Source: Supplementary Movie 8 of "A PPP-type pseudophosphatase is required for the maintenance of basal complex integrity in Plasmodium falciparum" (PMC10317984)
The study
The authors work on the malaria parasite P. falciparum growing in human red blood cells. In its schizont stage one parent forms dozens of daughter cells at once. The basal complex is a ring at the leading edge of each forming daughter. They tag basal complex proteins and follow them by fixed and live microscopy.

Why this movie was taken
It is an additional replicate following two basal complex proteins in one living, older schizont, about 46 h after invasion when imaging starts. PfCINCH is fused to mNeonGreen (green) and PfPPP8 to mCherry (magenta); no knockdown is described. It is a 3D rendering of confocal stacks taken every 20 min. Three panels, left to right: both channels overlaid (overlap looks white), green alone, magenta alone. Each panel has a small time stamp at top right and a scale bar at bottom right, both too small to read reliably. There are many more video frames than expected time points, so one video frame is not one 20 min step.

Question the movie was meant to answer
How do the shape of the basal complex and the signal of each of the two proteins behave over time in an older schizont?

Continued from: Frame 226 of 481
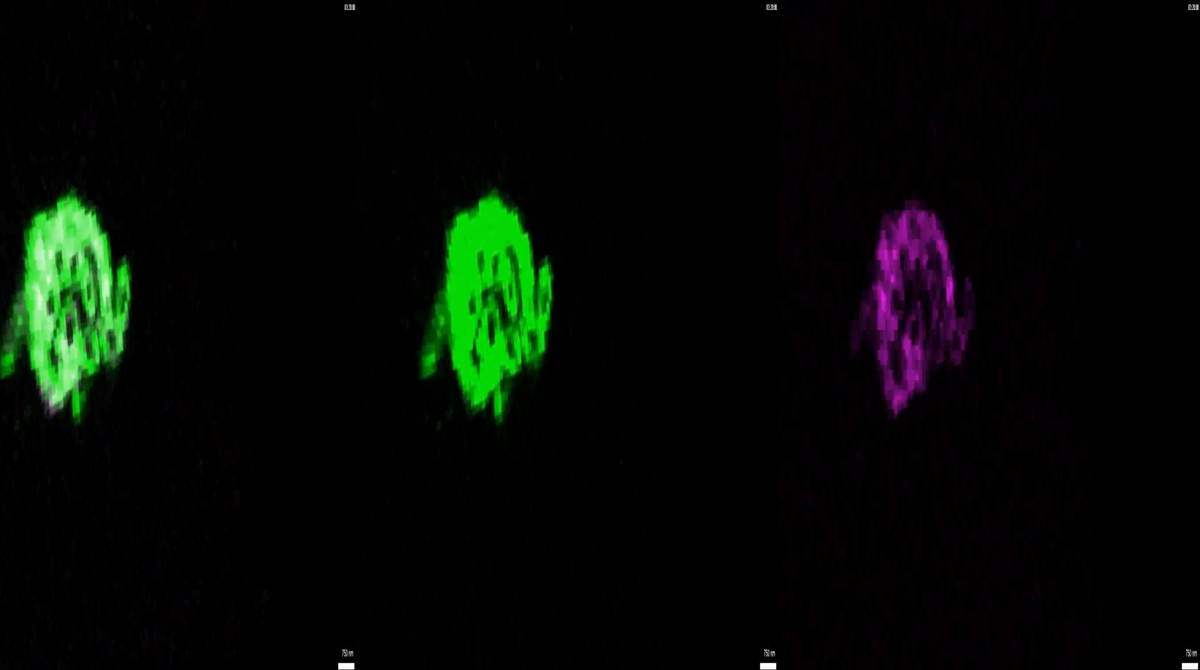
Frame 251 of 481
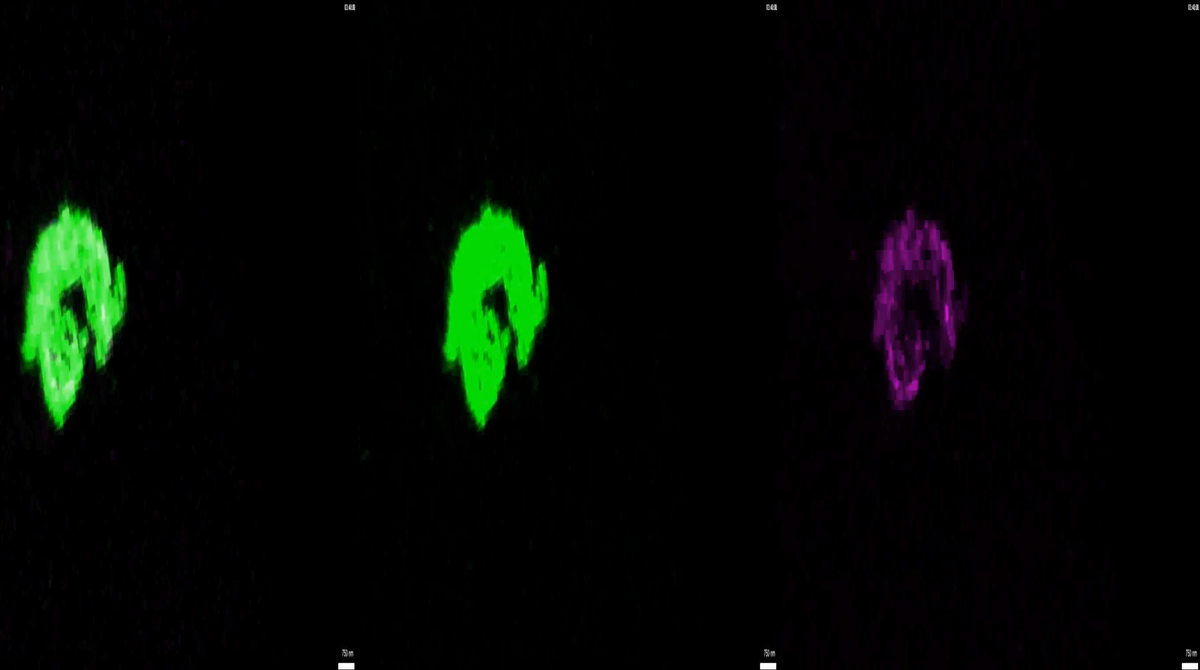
The basal complexes pack closer in one abrupt step, probably a new time point, then only turn slightly. Most small openings in the upper array close over, and the side strand seen earlier is no longer separate. The daughters' rings now form a dense arch around one central gap, with a tapered lower lobe across a cleft. Constricting rings would give smaller openings and denser label, so this modestly strengthens the case for narrowing. Tilting and overlap remain possible, and PfCINCH is too saturated to show single rings; PfPPP8 still resolves a few small loops in the lower lobe.

PfPPP8 dims across the array and is almost undetectable on the outer loop, while PfCINCH stays strong. This widening imbalance fits PfPPP8 leaving before PfCINCH, but faster mCherry bleaching would look the same, and saturation could hide a PfCINCH decrease. PfPPP8 no longer extends past PfCINCH at the lower tip, so that earlier offset was probably motion between channel exposures.

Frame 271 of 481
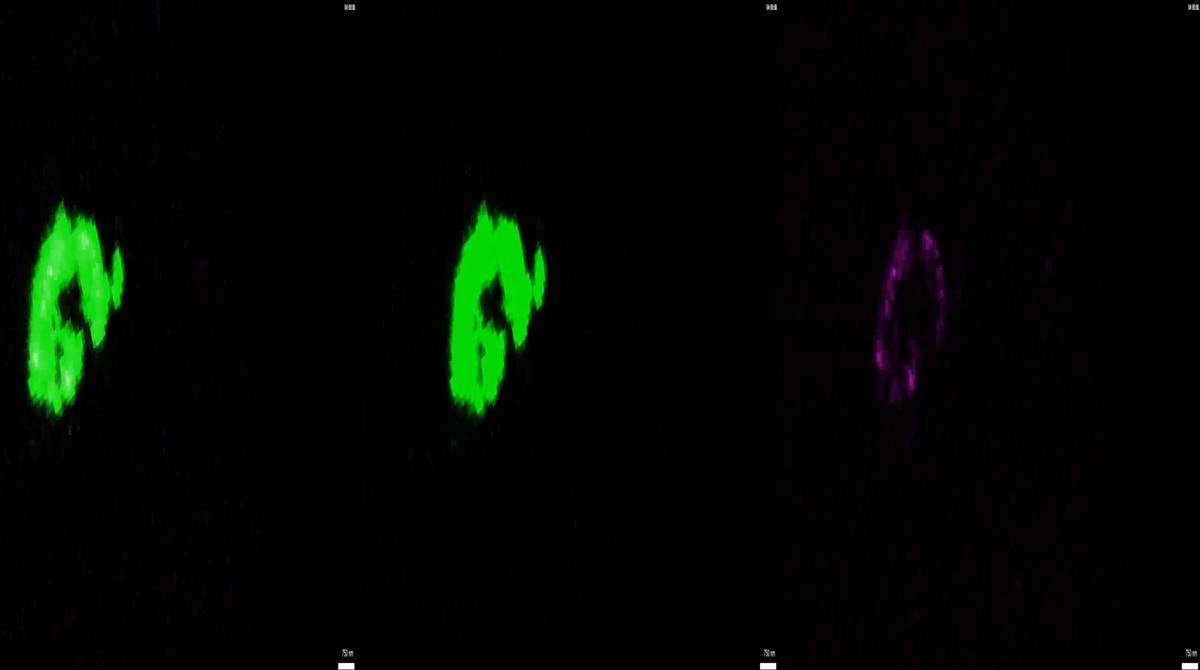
The basal complexes pack together again in one abrupt step, probably a new time point, and then hold nearly still. The lower lobe loses its tapered tip and most of its small loops, becoming a blunt block with one narrow slit that merges with the neighbouring flank. The central gap stays open. Narrowing rings would lose their openings this way, so the case for contraction strengthens slightly, but tilting and PfCINCH saturation still prevent following any single ring.

PfPPP8 falls sharply in the same step, from a mesh to broken, spotty arcs around the gap, and is not detectable on the outer strand, where PfCINCH remains strong. Contraction alone should concentrate a retained protein, so the dimming means PfPPP8 is leaving or being degraded, or mCherry is bleaching faster than rings condense. It stays steady during the slight turning, so viewing angle is unlikely to explain the drop. The spotty remainder could be uneven loss, or simply the brightest sites still above background.

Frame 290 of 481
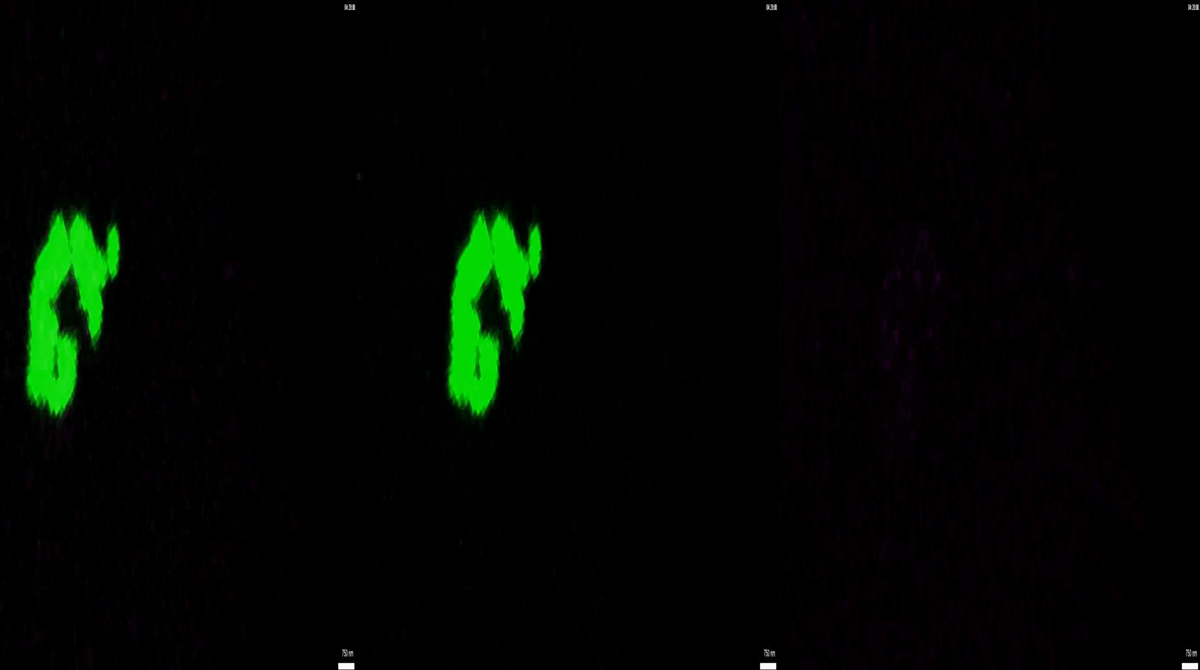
PfPPP8 almost disappears from the basal complexes in one abrupt step, probably a new time point, while PfCINCH stays bright along the whole array. Only a few PfPPP8 specks remain, barely above background, and they do not recover or fade further as the view holds nearly still. The loss has steepened over four successive 20 min steps, from about a sixth to a third, then nearly two thirds, and now about four fifths. Bleaching with similar exposures should remove a roughly constant fraction each time, and PfPPP8 had held its level between 2 h 20 min and 3 h, so this pattern favours selective release or degradation of PfPPP8. A display cutoff could exaggerate the last drop. No diffuse mCherry appears elsewhere in the parasite, but released protein could be too dilute to see.

The PfCINCH scaffold outlasts that loss. Its arch slims slightly, a seam separates the two upper limbs, and the outer strand shifts upward, but the central gap and lower slit persist. These are small changes that tilting could produce, so PfPPP8 loss is not accompanied by obvious further contraction, though saturation still hides individual rings.

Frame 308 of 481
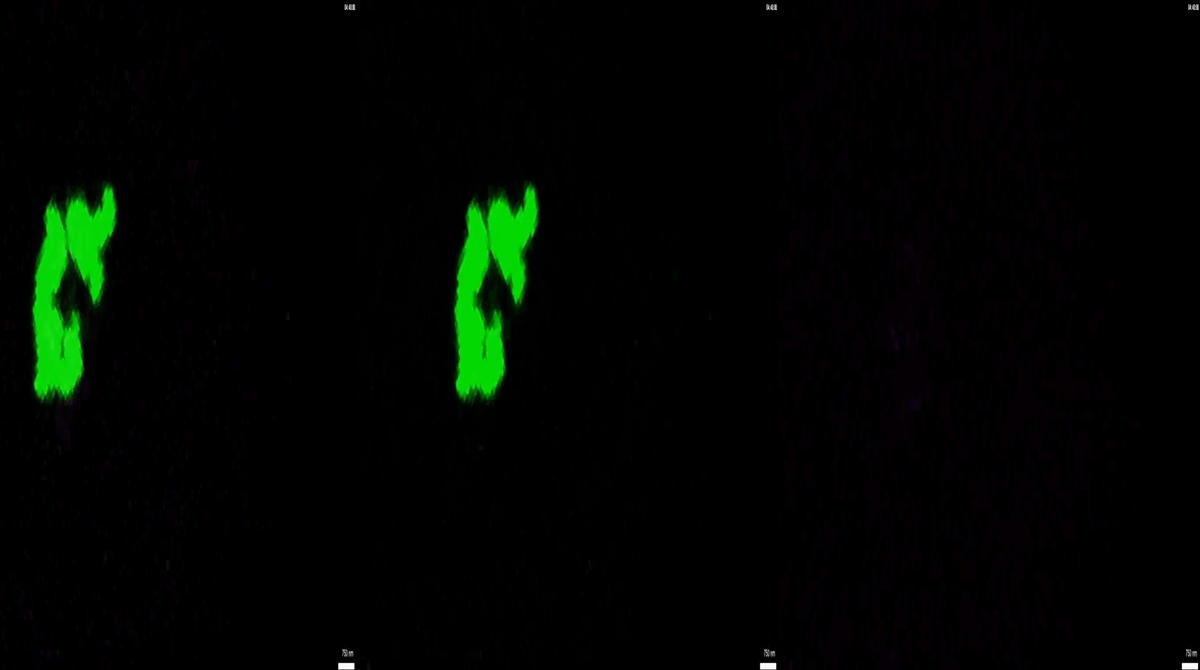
The basal complexes have now lost almost all detectable PfPPP8 but keep a continuous PfCINCH scaffold. In one abrupt step, probably a new time point, the few PfPPP8 specks give way to a faint smear barely above background, and nothing returns as the view then turns slightly. With so little signal left, this adds little to the choice between release, degradation and bleaching, but it shows that PfCINCH does not need PfPPP8 at its earlier level to stay at the rings.

In the same step the PfCINCH array compacts a little more: the outer strand joins the neighbouring limb in a Y shape, and the central gap and lower slit narrow. Continued constriction or closer packing of daughters would do this, but so would a tilt that overlays the strands. A dim PfCINCH haze in the gap could be blur or a small released pool. The array remains one cluster, so the daughters have not dispersed and egress is not evident.

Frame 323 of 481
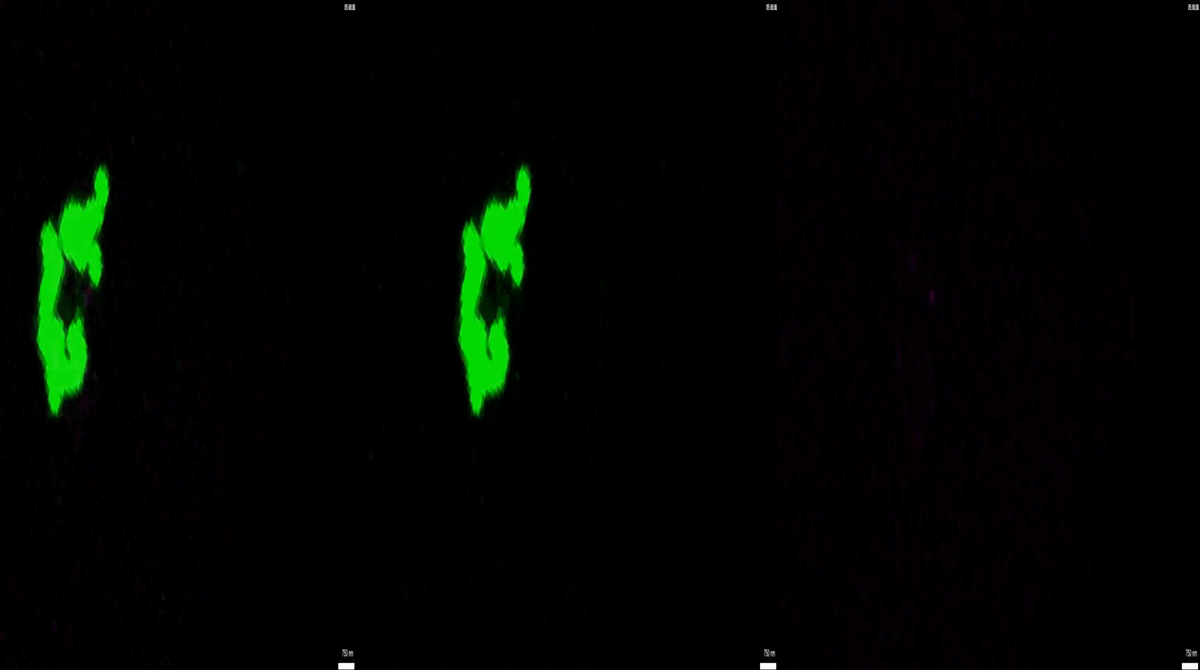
The basal complexes keep their PfCINCH scaffold with almost no detectable PfPPP8, and their array shifts modestly in one early step, probably a new time point, before turning slowly. In that step the blunt lower lobe becomes tapered and the flank slims; during the turn the outer strand extends further above its neighbours. The central gap lengthens slightly instead of closing, so the narrowing I described last time was probably at least partly tilt. Slimmer limbs could mean tighter rings or less PfCINCH, but saturation and viewing angle prevent a choice.

One PfPPP8-channel speck appears at the gap's edge, beside the main PfCINCH strands, and persists through the turn. It could be a small remnant or background, and does not amount to recovery on the rings. The dim PfCINCH haze also remains in the gap, so it is not a flicker, but blur, weakly labelled structures and a small released pool all remain possible. The daughters' rings have not dispersed.

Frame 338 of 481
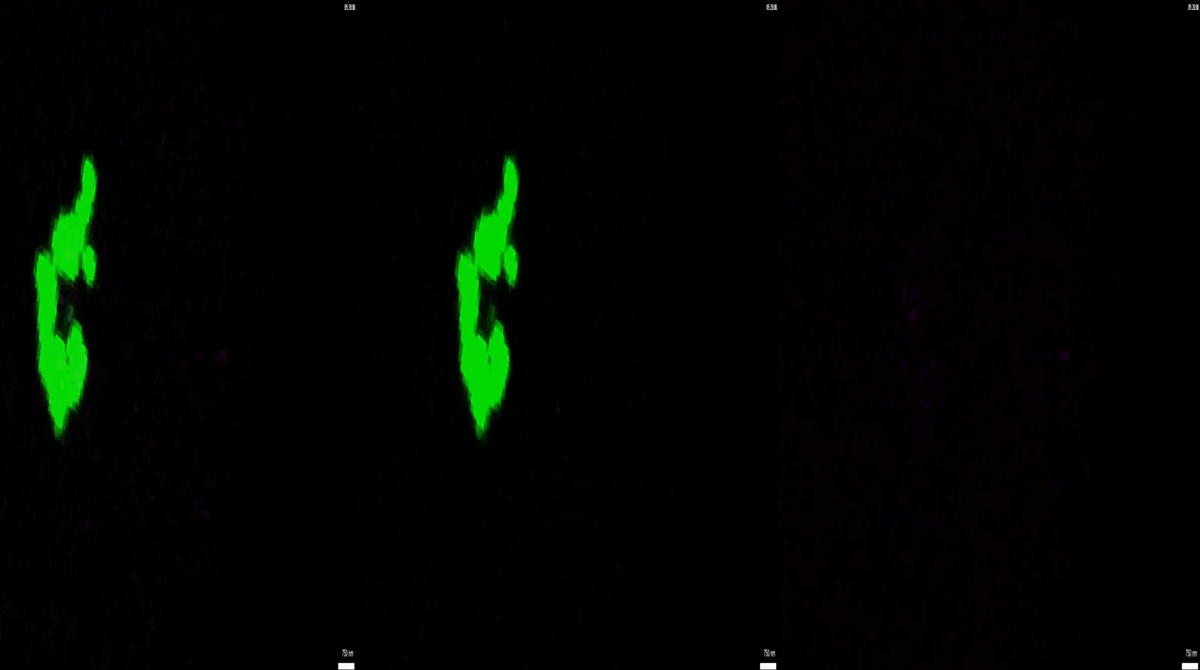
The basal complexes keep a bright PfCINCH scaffold without PfPPP8 recovery, and their array rearranges modestly in one early step, probably a new time point, before turning slowly. In that step the lower slit shrinks to a pinhole and a small PfCINCH body becomes more distinct from the upper cluster. Constricting rings could close the slit and pull apart from neighbours, but the further clearing around that body during the turn shows that viewing angle contributes, so daughter separation is not established.

The dim PfCINCH haze in the central gap condenses into a short strand above the lower lobe and stays there. That weakens the case for a diffuse released pool and favours a weakly labelled structure, perhaps a faint ring or remnant. A PfPPP8-channel speck lies close to it, but a similar speck appears well outside the array, so such specks cannot be distinguished from background. The array remains clustered, with no sign of egress.

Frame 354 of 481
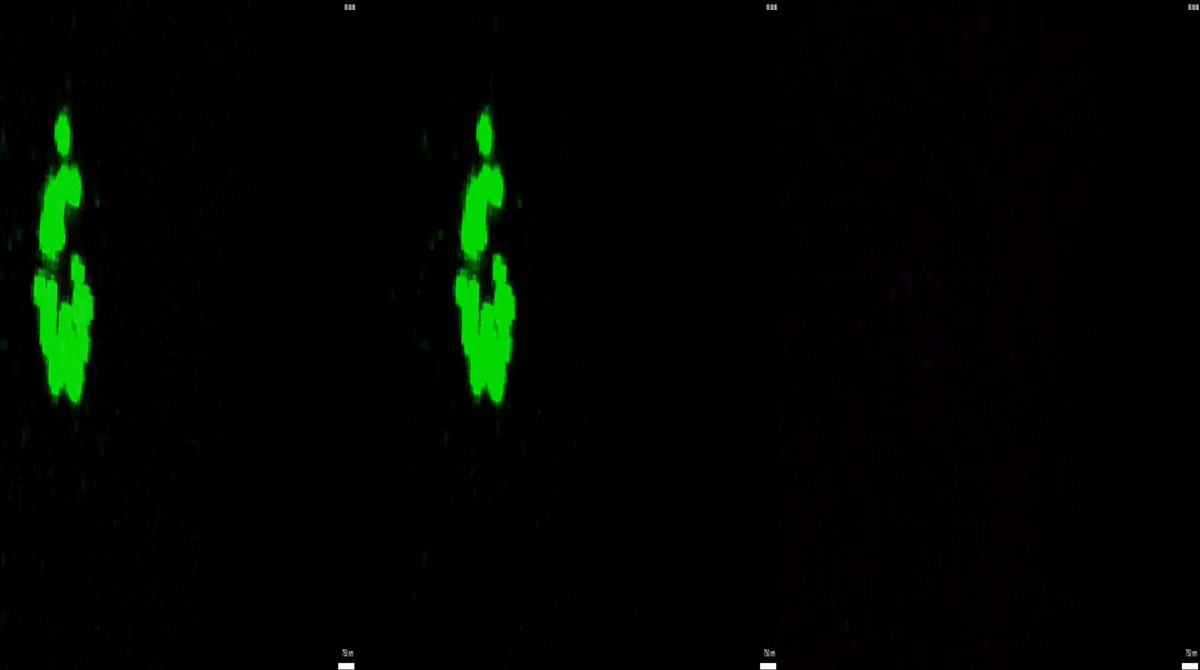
The PfCINCH scaffold begins to break into separate pieces, the clearest sign yet that the daughters' basal complexes are becoming discrete. In a modest first step, the lower pinhole is replaced by a notch and the lower lobe's inner limb reaches further into the central gap. After a nearly still stretch, a sharper step leaves the outer strand as an isolated body, separates the upper cluster from the lower array except for a faint bridge, and divides the lower lobe into finger-like strands. The two steps are the 5 h 40 min and 6 h time points, so this took at most 40 min. Narrowed rings pulling apart would look this way, but so would tilting, or PfCINCH loss from weak connections.

Faint PfCINCH-channel specks appear around the array at the second step. They lie mostly close to it, while the background farther away is unchanged and the array itself stays at the display ceiling, so they are probably real PfCINCH rather than noise: shed material, or weakly labelled bodies at the array's edge. The short strand in the gap is gone, so it was either transient or has merged with the inner limb. PfPPP8 does not recover. The pieces stay close together, so egress is not evident.

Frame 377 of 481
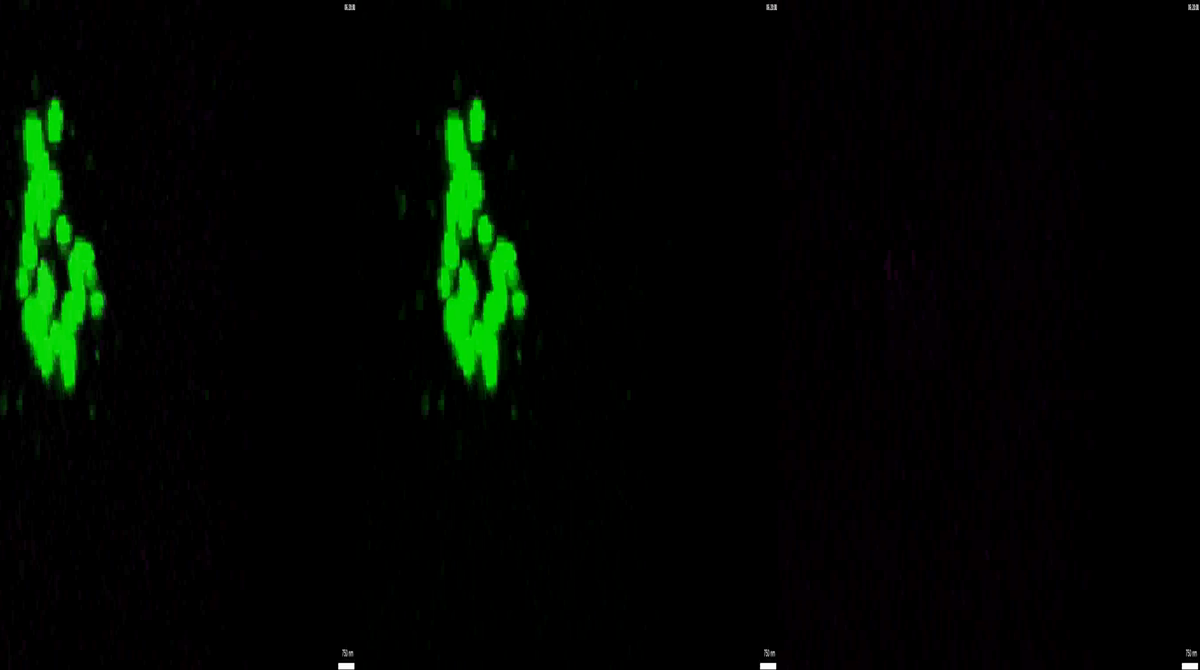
The basal complexes resolve further into small, discrete PfCINCH bodies, probably individual daughters' rings that have narrowed until no opening can be seen. After a long stretch of only slight turning, one abrupt step to the 6 h 20 min time point turns the smooth upper cluster and finger-like lower lobe into knobbly chains. Two new compact bodies stand apart, one between the upper cluster and the right limb and one on the outer flank. Contracted rings on separating daughters would look like this, and so would a tilt that unstacks them. Falling PfCINCH is a poor explanation, because the bodies stay at the display ceiling and the array's total signal rises.

The upper cluster now connects to the lower array along one flank, so the separation I described last time was at least partly a matter of viewing angle. The array's projected area grows by about a quarter in this step, its first marked increase after hours of compaction, as loosening daughters might make it, but it stays one group, without evident egress. The surrounding PfCINCH specks become brighter and more numerous, again mostly close to the array, which favours shed material or weakly labelled bodies over noise. A few PfPPP8-channel streaks over the array are too faint to count as recovery.

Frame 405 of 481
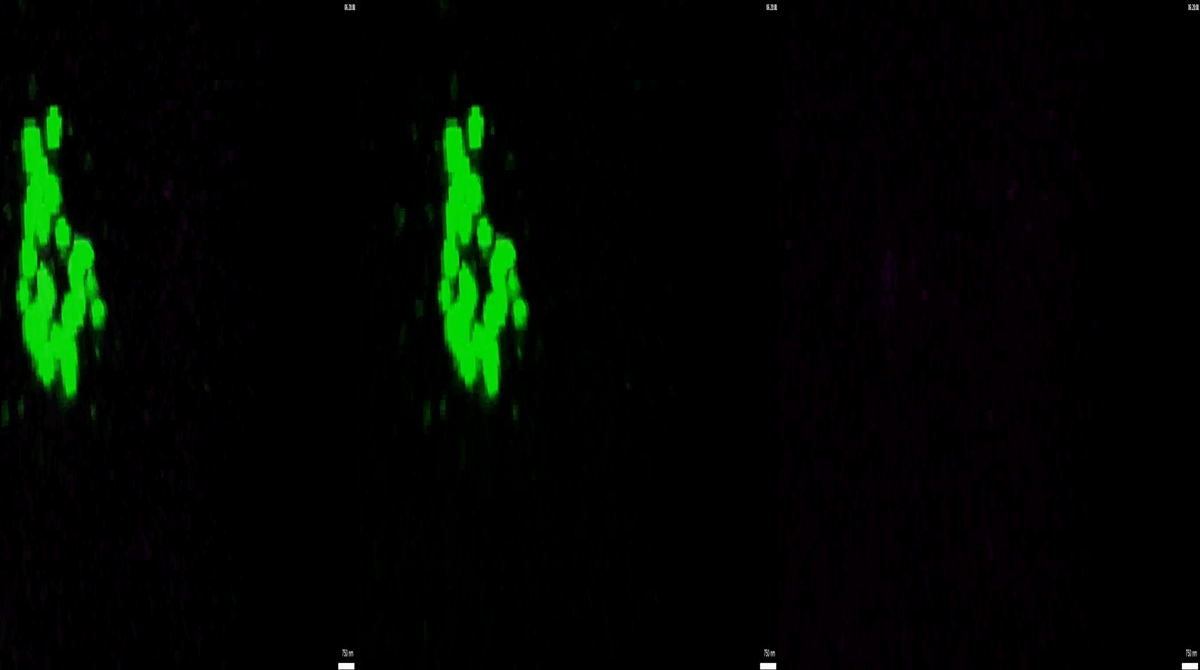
The basal complexes show no clear biological change here. PfCINCH stays in the same knobbly chains and compact bodies while the view swings slightly one way and then partly back, so this is a single time point. The isolated body beside the upper cluster, the one between that cluster and the right limb, and the one on the outer flank all survive the swing. That suggests they are real, discrete structures, probably narrowed rings of individual daughters, although the swing is too small to exclude rings that are open but seen edge-on. A slender strand between the right limb and the flank body becomes easier to see, as a slight change of angle would produce.

The array neither spreads nor loses pieces, so there is no sign of egress. The surrounding PfCINCH specks keep their places and crowd close around it, leaving the more distant background clean. Random noise would not gather there, so they are probably shed PfCINCH or dim bodies at the edge of the daughters. PfPPP8 does not return: its channel holds only faint smears and specks, some well outside the array, at background level.

